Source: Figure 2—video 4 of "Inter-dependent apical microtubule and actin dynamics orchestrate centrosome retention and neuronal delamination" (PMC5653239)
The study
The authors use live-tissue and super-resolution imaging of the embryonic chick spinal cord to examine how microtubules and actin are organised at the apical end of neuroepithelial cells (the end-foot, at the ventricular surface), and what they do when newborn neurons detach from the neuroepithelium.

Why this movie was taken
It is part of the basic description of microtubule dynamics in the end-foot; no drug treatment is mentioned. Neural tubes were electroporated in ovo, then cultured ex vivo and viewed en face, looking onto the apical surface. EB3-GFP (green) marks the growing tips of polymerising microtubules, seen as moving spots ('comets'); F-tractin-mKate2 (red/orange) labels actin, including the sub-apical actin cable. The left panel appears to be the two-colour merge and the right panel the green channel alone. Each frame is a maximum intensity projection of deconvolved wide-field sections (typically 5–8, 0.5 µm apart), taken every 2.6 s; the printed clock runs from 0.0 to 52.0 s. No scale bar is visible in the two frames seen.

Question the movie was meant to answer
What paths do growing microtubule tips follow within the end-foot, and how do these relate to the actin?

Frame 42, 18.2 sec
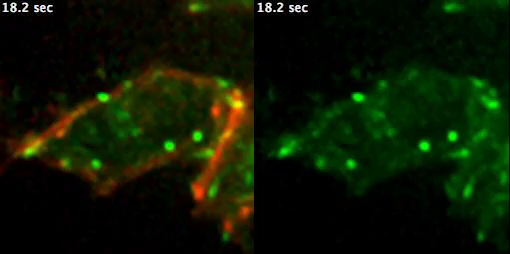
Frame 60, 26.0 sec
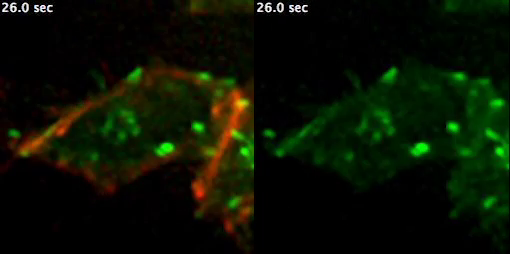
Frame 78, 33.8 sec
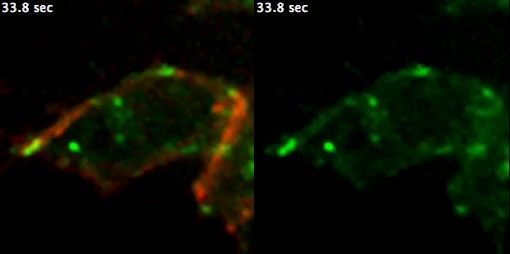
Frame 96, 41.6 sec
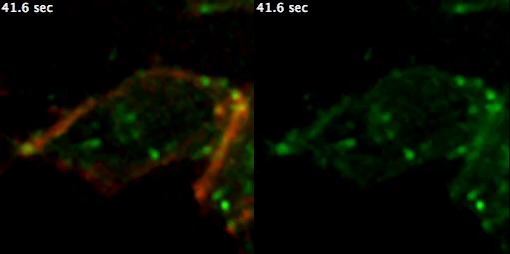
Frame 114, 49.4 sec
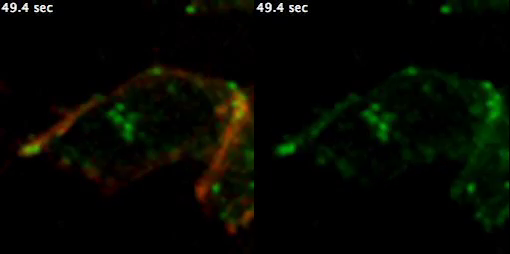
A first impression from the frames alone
Growing tips from both cells approach the same stretch of shared border, and the neighbour's tip seems to stall there. Seen: an EB3 spot inside the labelled neighbour steps toward the shared F-tractin border at 26.0, 28.6 and 31.2 s, then stays almost in place on the border at 33.8 and 36.4 s before a small shift at 39.0 s. At 31.2-33.8 s a streak in the main cell is heading for the same stretch from the other side. EB3 spots also sit at nearly this place at 0.0 and 7.8 s, and each is followed by a similar short step toward the border's lower end. Established: junctions in other epithelia can capture or tether microtubule ends. Inference: this may be a preferred landing site on the junction, perhaps matched in the two cells. The notes treated these border spots mainly as tips running along the cable, without resolving which cell supplied them.

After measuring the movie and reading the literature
Microtubule tip pauses where cells meet; ordinary behaviour
In a chick spinal-cord end-foot movie, one growing microtubule tip from a neighbouring cell reaches the shared border and lingers there for about five seconds, but similar pauses occur elsewhere, no opposing tip is seen to arrive, and a special or matched landing site is not shown.

The tests that a matched landing site needs come first, because none supports it. An opposing tip was seen to arrive in 0 of 1 candidate cases. Arrivals do not cluster convincingly: 3 of 6 objectively linked contacts start at this spot, which chance gives with P=0.12 in a 4-pixel window and 0.36 or more in wider ones; using the whole bar, 3 of 11, P is 0.40 or more. Depth, and repetition between two labelled cells, cannot be tested in these movies.

What remains is one real event. After collapsing repeated frames to 21 time points and correcting drift, an EB3 spot in the neighbour makes two 10.9-pixel steps to the border, slows to 4.8 and 1.7 pixels, and then moves 8.3 pixels down the border. That is about 0.13 um/s on approach, using the published bar. Only this visit, 1 of 3, shows a pause. It dims as it slows, and at 33.8 s it becomes wider with a higher integrated signal, so several tips or depths may overlap. "One stalled tip" is an inference. The main cell's streak is still about 25 pixels short of the border at 33.8 s.

Some results favour the first reader. The three visits first touch within 2 pixels of one another along the border after drift correction, and all step downward by similar amounts. A 2-pixel window chosen afterwards would look mildly unusual. The site is probably beside a three-cell corner, though no junction marker shows it. Border steps are also somewhat slower than interior ones in all three tracked movies, though linking is rough and slow steps are common everywhere. The upper-corner spot I use as a comparison is poorly fitted at two time points, so it too may be several tips.

The simplest account is the paper's own: radial microtubules grow out, bend at the periphery and run along the actin cable. Arrival across the border and departure along it fit that, but the turn itself and any capture were not seen. The paper's tracks in this movie lie on other borders; its fixed-tissue alignment figure and summary diagrams score no landing sites. Its Discussion already raises recruitment of plus ends by junctions and the opposite, repulsion at N-cadherin. Nine searches found nothing on matched landing, which says little without evidence for it here. The event is real, its special meaning unsupported, and its interest low.

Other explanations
1. Preferred capture site on the junction or beside a three-cell corner. Test needed: do arrivals cluster beyond chance, and in other cells? Run here; not supported, in one cell pair only. With objectively linked contacts, 3 of 6 (border without its ends) or 3 of 11 (whole bar) start at the site; a cluster of 3 in a 4-px window has P=0.12 or 0.40, and in wider windows P=0.36-0.98. An earlier version with seven hand-picked contacts gave 0.10-0.25 at 3 px and 0.014-0.037 at 1 px. In its favour: a 2-px window, chosen after seeing the data, would give very roughly P=0.04 for 6 contacts and 0.17 for 11 (my analytical estimate, not simulated). Also against: the most occupied stretch of the bar is its upper end, with 6 occupied time points per 8-px bin against 5 here. About 12%.
2. Several tips, or tips at different depths, overlapping in projection. For: wider blob and higher integrated signal at 33.8 s, weak spot at 36.4 s. Against: centre nearly constant. Depth cannot be tested in a maximum projection. Compatible with the best explanation; about 45% for some contribution.
3. Main-cell streak is the 36.4-39.0 s spot. Needs about 24 px in one interval against 9-12 px for this approach. About 8%.
4. Matched arrivals in the two cells. Needs resolved tracks on both sides: 0 of 1 candidate arrival seen. At 0.0 s spots do sit on both sides, (208,157) and (222,150), one instance without known origin. About 3%.
5. Display artefact, drift or repeated frames: excluded for the approach. Bleaching is strong (background 77 -> 5) and limits late brightness comparisons.
Percentages overlap because rival 2 can coexist with others.

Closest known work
Nearest, opened: PMC5653239, the source paper (same movie, same bend-and-run behaviour). Left over: the neighbour's tip slowing at the right-hand border, 1 event, not tracked there, but an instance of the behaviour it reports. Its Discussion cites Stehbens 2006 and Waterman-Storer 2000 (plus-end recruitment by junctions), Plestant 2014 (repulsion at N-cadherin) and Bellett 2009; I read these only as cited.
PMC5341938 (passages opened): EB1 tips near cortical gamma-actin in MCF7 cells, radial microtubules often turning tangentially; fixed cultured cells, no two-cell comparison.
PMC1971230 (abstract opening only): EB3 regulates microtubule dynamics at the myoblast cortex.
PMC6894751 (abstract opening only): an adhesion molecule resident at tricellular adherens junctions in Drosophila; relevant only to a possible corner specialisation.
Nine searches returned no paper on matched tips from two cells at one junctional spot; word matching in titles and abstracts is a limited test.

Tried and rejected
Repeated file frames as extra time points (collapsed to 21). Drift as the cause (pause and approach survive correction). First automatic linking picked up the printed clock, repeated with a mask; residual mislinks remain. First clustering test used hand-picked, pixel-rounded contacts; replaced by an objective, drift-corrected one, whose own linking may merge or split tips. Cross-movie landing-site repeat: fig4-video1 tracks too crowded. Could not be run: depth of each tip, which cell supplied the 0.0 and 7.8 s spots, correlation of arrivals in the two cells.

